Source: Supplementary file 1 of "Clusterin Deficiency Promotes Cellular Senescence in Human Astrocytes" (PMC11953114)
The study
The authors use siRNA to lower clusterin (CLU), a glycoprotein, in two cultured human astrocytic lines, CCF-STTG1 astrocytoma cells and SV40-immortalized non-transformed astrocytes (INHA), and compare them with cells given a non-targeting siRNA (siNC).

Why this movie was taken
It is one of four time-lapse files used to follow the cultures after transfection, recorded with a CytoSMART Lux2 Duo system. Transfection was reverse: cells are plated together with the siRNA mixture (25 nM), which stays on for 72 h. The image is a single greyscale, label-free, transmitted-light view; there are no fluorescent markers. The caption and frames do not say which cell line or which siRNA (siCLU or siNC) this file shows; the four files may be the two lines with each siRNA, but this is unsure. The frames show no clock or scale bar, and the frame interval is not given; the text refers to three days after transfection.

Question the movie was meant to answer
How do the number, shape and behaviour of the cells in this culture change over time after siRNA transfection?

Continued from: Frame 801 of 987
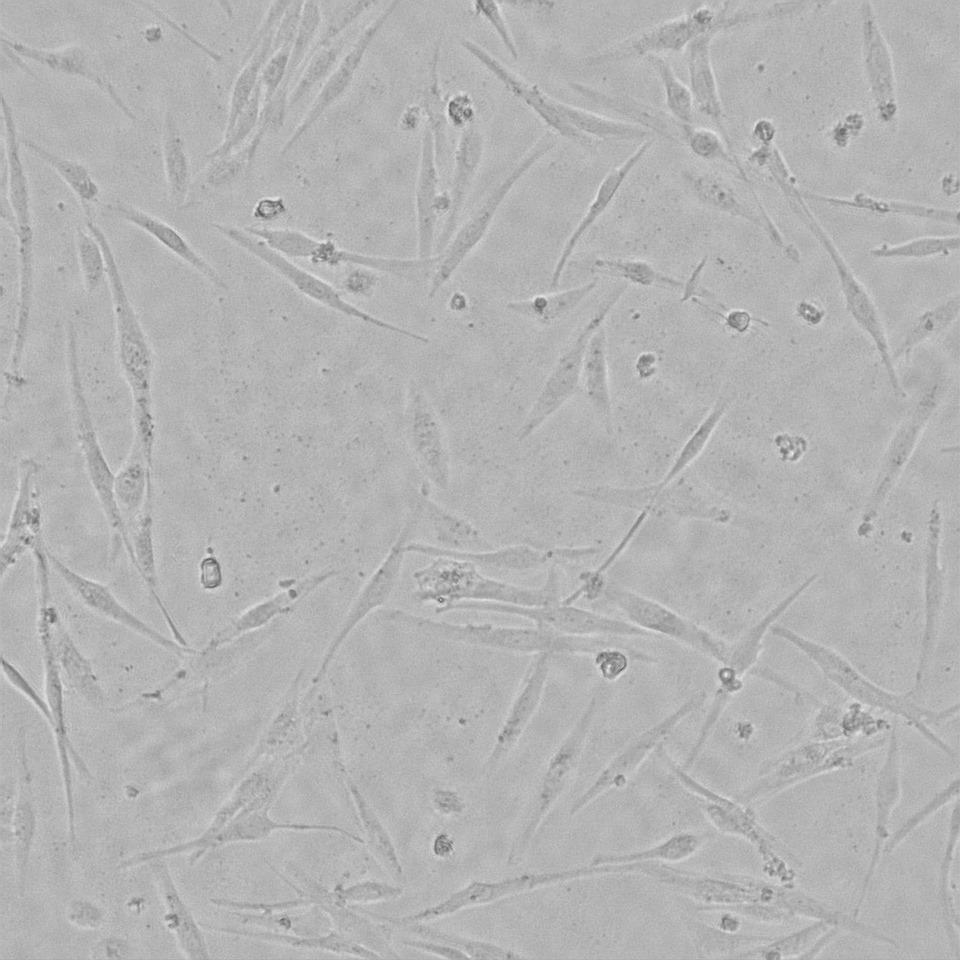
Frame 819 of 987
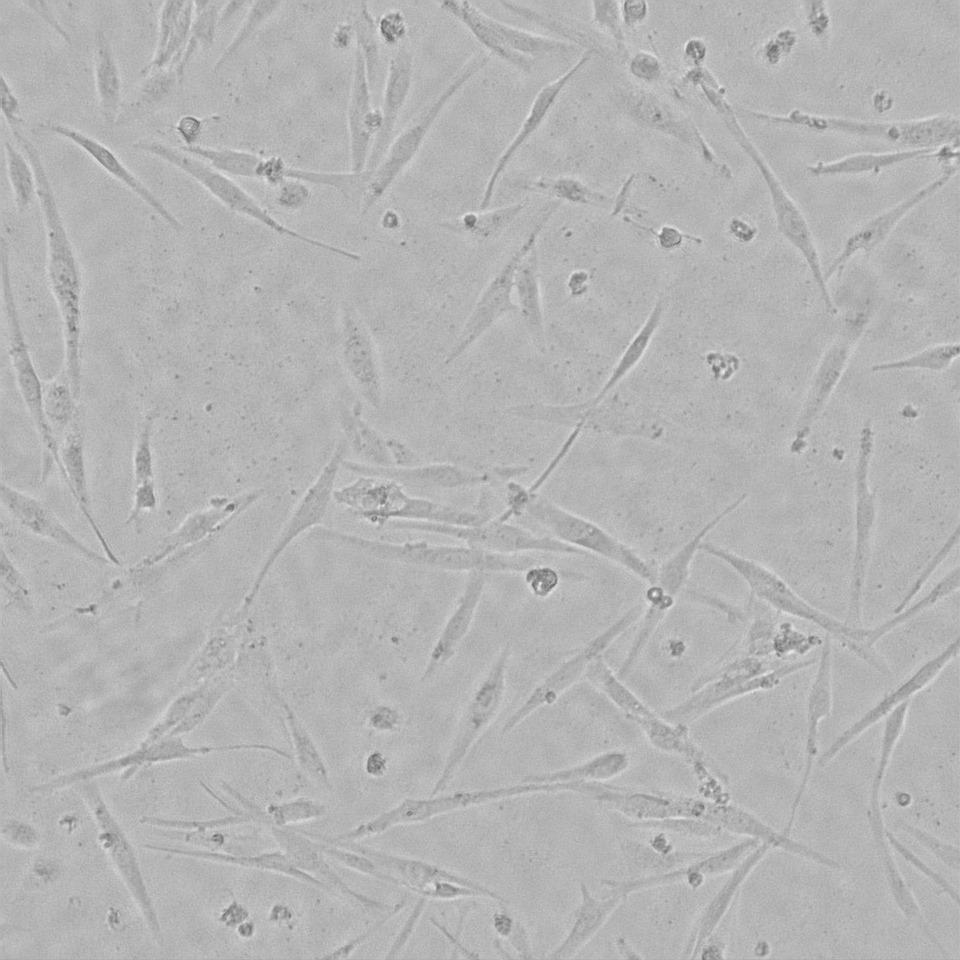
One astrocytic cell now very probably completes mitosis, settling the question left open at frame 801. The isolated spindle that had rounded up becomes two stacked lobes by frame 804. The upper lobe then lengthens, and by frame 819 it is a tapered, flattened cell, with a denser body at its lower end putting out a small foot. Two lobes on the mother's axis followed by re-spreading fit actomyosin-ring cytokinesis and rebuilt adhesions, and argue against apoptosis, though a thin bridge may still join the daughters.

The other refractile body, by the long spindles, carries a thin arm but does not re-spread, so its fate stays open. An upright spindle near the top edge is replaced by a round body by about frame 816, another possible mitotic entry or death. Below the dark, knobbly body, a spindle abruptly withdraws its near end between frames 813 and 816, probably as adhesions release.

The view has shifted, so cells seen only now are not births. Clusterin's effect remains unreadable.

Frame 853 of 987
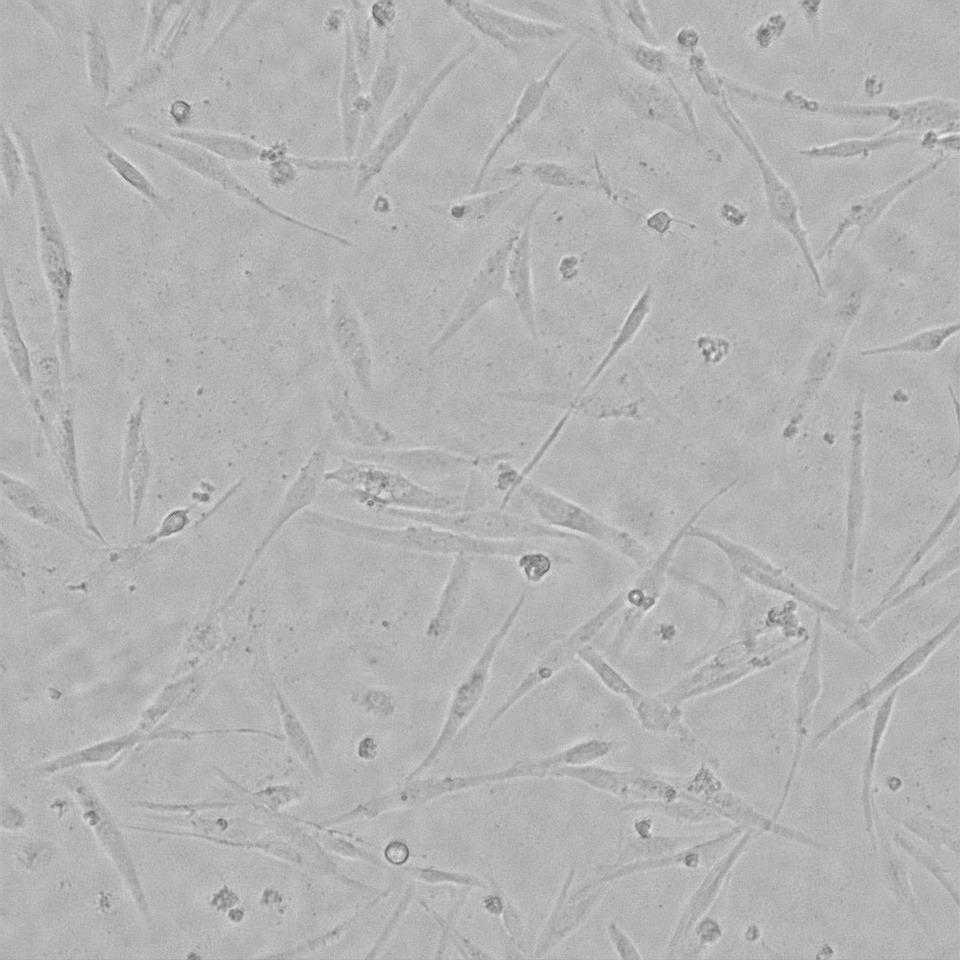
The division called at frame 819 is now well supported. The former dense lower body and its tapered sister have become two slender, attached cells lying side by side, so both rebuilt adhesions and polarised. Near the top edge, the rounded spindle probably divides too: its body narrows into lobes at frames 823 to 827 and a tapered, attached cell extends from it by frame 831, although its partner lies at or beyond the edge of view. The granular oval cell beside it was there all along and only flattens.

Other cells enter the round state. Among the lower spindles one thickens at frame 831 and is a smooth sphere by frame 837, with beads left along its former process; mitotic entry is likeliest, yet it has not cleaved by frame 853. Between frames 849 and 853, a ragged spindle near the new daughters contracts into a dense, bright-edged body with knobs beside it, from early apoptosis or mitotic rounding. The refractile body by the long spindles loses its arm without re-spreading, so death is likelier there.

One upper-left spindle shortens and thickens, probably by rear retraction, while another near the centre lengthens. Clusterin's effect remains unreadable.

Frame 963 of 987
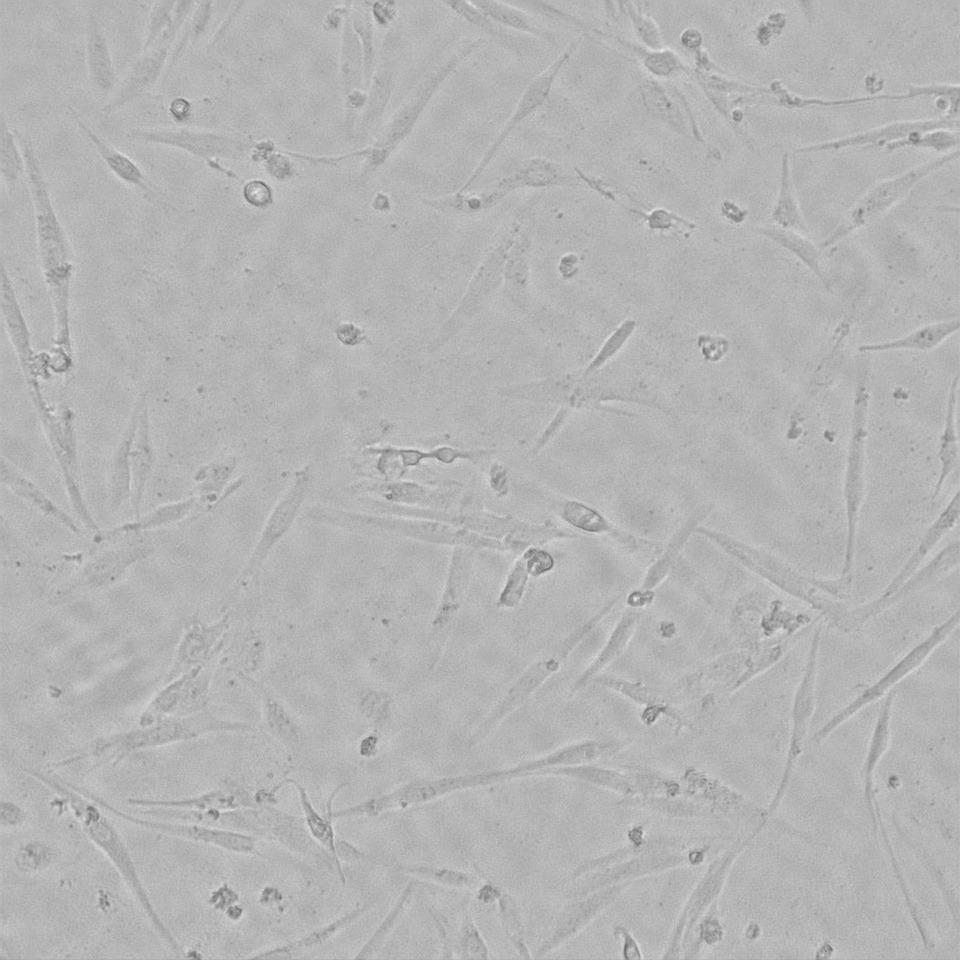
Several astrocytic cells divide in this interval, the most active so far. The cell that contracted at frame 853 cleaves by frame 865 and gives two attached cells, so it was in mitosis. The tall spindle near the upper right is a sphere from frame 889, blebs heavily at 909, and is two spread cells by about 921. The spindle below the dark cluster rounds at 895, cleaves by 911 and yields two cells that both crawl toward the cluster. The spindle with round riders rounds at 925 on thin retraction fibres and gives two slender cells end to end from 933. Beside the vacuole-like cluster, a cell rounds at 931, cleaves at 939, and its daughters stay joined by a thin bridge. Between the two tall left-hand spindles, a sphere at 955 has two lobes by 963. Blebbing at cleavage therefore does not mean death.

The sphere from frame 837 behaves differently. It stays round for about 110 frames, shifts abruptly between frames 913 and 915, probably after losing its hold, then at frame 947 spreads as one many-armed cell. No cleavage is visible, which suggests prolonged arrest and exit without cytokinesis, or simply re-attachment.

Death also continues: an isolated oval cell rounds by 909 and a second cell by 931, and each shrinks to a dark knob. A new sphere on the upper-left spindle remains undecided. Clusterin's effect remains unreadable.

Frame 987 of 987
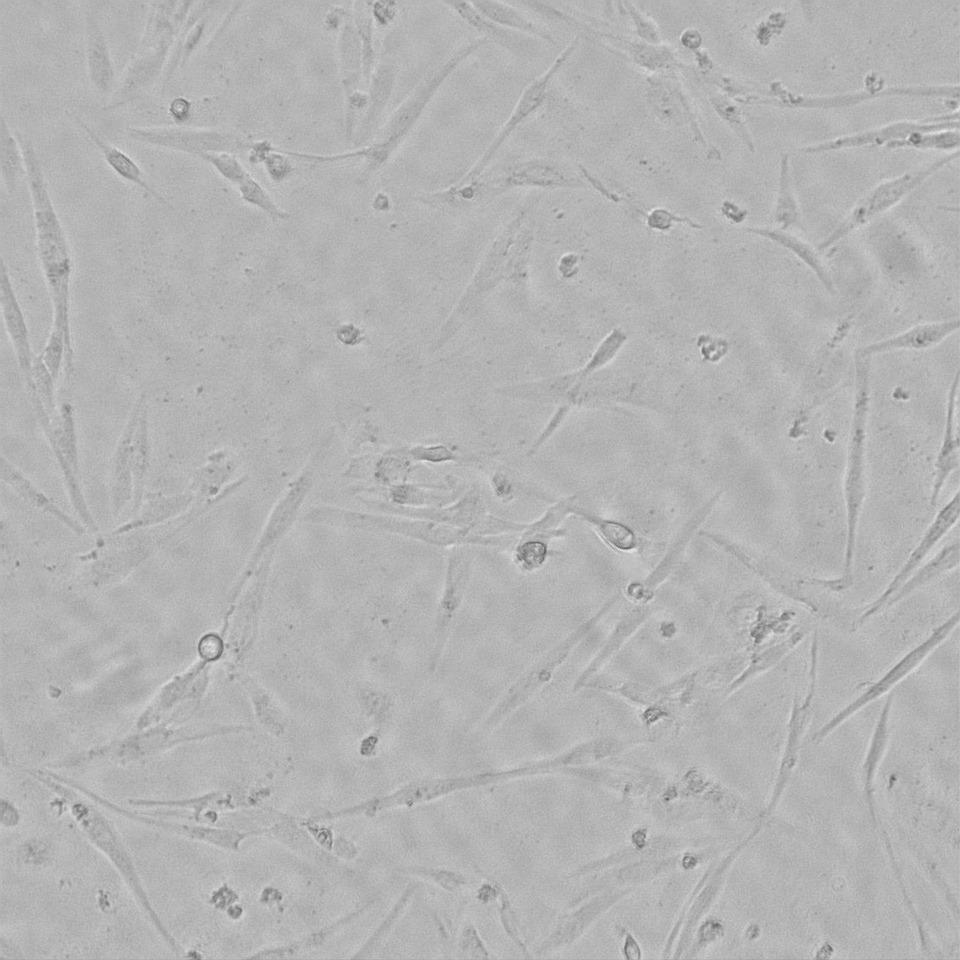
The sphere left undecided on the upper-left spindle was a dividing cell. It lengthens by frame 967, shows two lobes by 969 to 971, and by 987 is two flattened cells lying end to end, as cytokinesis followed by renewed adhesion would produce. The two lobes between the tall left-hand spindles also flatten, from about frame 973, into attached, elongated cells, completing that division.

In the lower-left group, a many-armed cell pulls in at about frame 973 and becomes a smooth sphere, tethered to its neighbours. Mitotic entry is likely, but the movie ends before any daughters appear. The cell that had stayed round so long and then spread as one gathers its arms again by frame 985, so its recovery may be incomplete.

Near the centre, the trailing daughter of the earlier division draws in its rear and tucks against the dark cluster, which stays put, while the oval cell beside it slides away and draws out a thin tail, showing rear adhesions still holding.

This culture ends adherent, motile and dividing, with sporadic deaths. Clusterin's effect needs the matched siRNA control.

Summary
Human astrocytic cells turn free dish surface into a working substrate: they adhere, flatten, polarise, crawl and divide. At frame 1 they are round, singly or in clumps, just meeting the siRNA. By frame 5 they show knobs and thin skirts; by about frame 26 many are broad, ragged sheets, and by frames 67 to 88 many are spindles. Integrin adhesions, Rac-driven actin protrusion and actomyosin contraction probably drive this sequence, though none is labelled here.

From about frame 129 onward the cells crawl, extend and withdraw processes, and switch between spindle and branched shapes. Divisions are few at first (near frames 143, 443, 671 and 681) and then more frequent: about nine cells cleave between frames 803 and 969, and another rounds at 973. Most cells go from rounding to two lobes in roughly 8 to 16 frames and re-spread soon after. Scattered other cells round up, shrink or break into knobs and never re-spread, in every part of the movie (for example frames 97 to 113, 281, 391, 447, 581, 609, 673 and 933). The culture ends adherent, motile and dividing, with many refractile bodies remaining.

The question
The movie answers it partly. Shape and behaviour are clear: round cells become mostly elongated, motile spindles and remain so to frame 987, with reversible branching. Both division and death occur throughout, and divisions become more frequent after about frame 795. Net change in number is not established, because the view shifts (frames 205 to 207, 511, 529 to 531, 553, 803, 819 and 853) and initial clumps hide cells, but final density is not obviously much higher.

The effect of clusterin loss is not answered by this file, because its cell line, siRNA and frame interval are not stated. The companion files help only as a guess. Supplementary file 2 has almost the same length, similar cells and view jumps at the same frames (511 and 529 to 531), so it is probably the well recorded in parallel. It shows more than forty cells cleaving, many from about frame 180 on, and ends clearly denser. Files 3 and 4 form another likely pair: one nearly fills the dish, the other stays sparser with many knobbly clusters. This culture is thus the slower-growing of its pair. That would fit siCLU, and clusterin silencing does lower proliferation in a laryngeal carcinoma line (PMC4016627), but unequal plating or transfection stress could do the same.

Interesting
First, the parallel culture divides steadily while this one divides rarely until about frame 795. Cells here may be delayed in the cell cycle and then resume. I am fairly sure of the difference, not of its cause. A FUCCI reporter in siCLU, siNC and untransfected wells, with clusterin measured over time, would test it.

Second, daughters often re-spread along the mother's axis, end to end (frames 671 to 705, 933 to 957 and 969 to 987), with beaded fibres left along that axis during rounding. In other cells retraction fibres guide daughters back into the mother's footprint (PMC7614879). I am fairly sure of the pattern; one pair instead lay side by side by frame 853. Laser cutting of the fibres would test it.

Third, one cell rounds at frame 837, stays spherical for about 110 frames, then spreads at frame 947 as a single cell. This resembles mitotic slippage, exit from arrest without cytokinesis (PMC6274067), but no nucleus is visible and the sphere moves abruptly at frames 913 to 915, so a cell that merely detached and re-attached is possible. A histone reporter would show whether it entered mitosis.

Fourth, some flat cells carry vacuole-like clusters for long periods without detaching (frames 531 to about 927). These could be stress vacuoles or engulfed dead neighbours. Annexin V and lysosome markers, compared between siCLU and siNC cultures, would distinguish them.

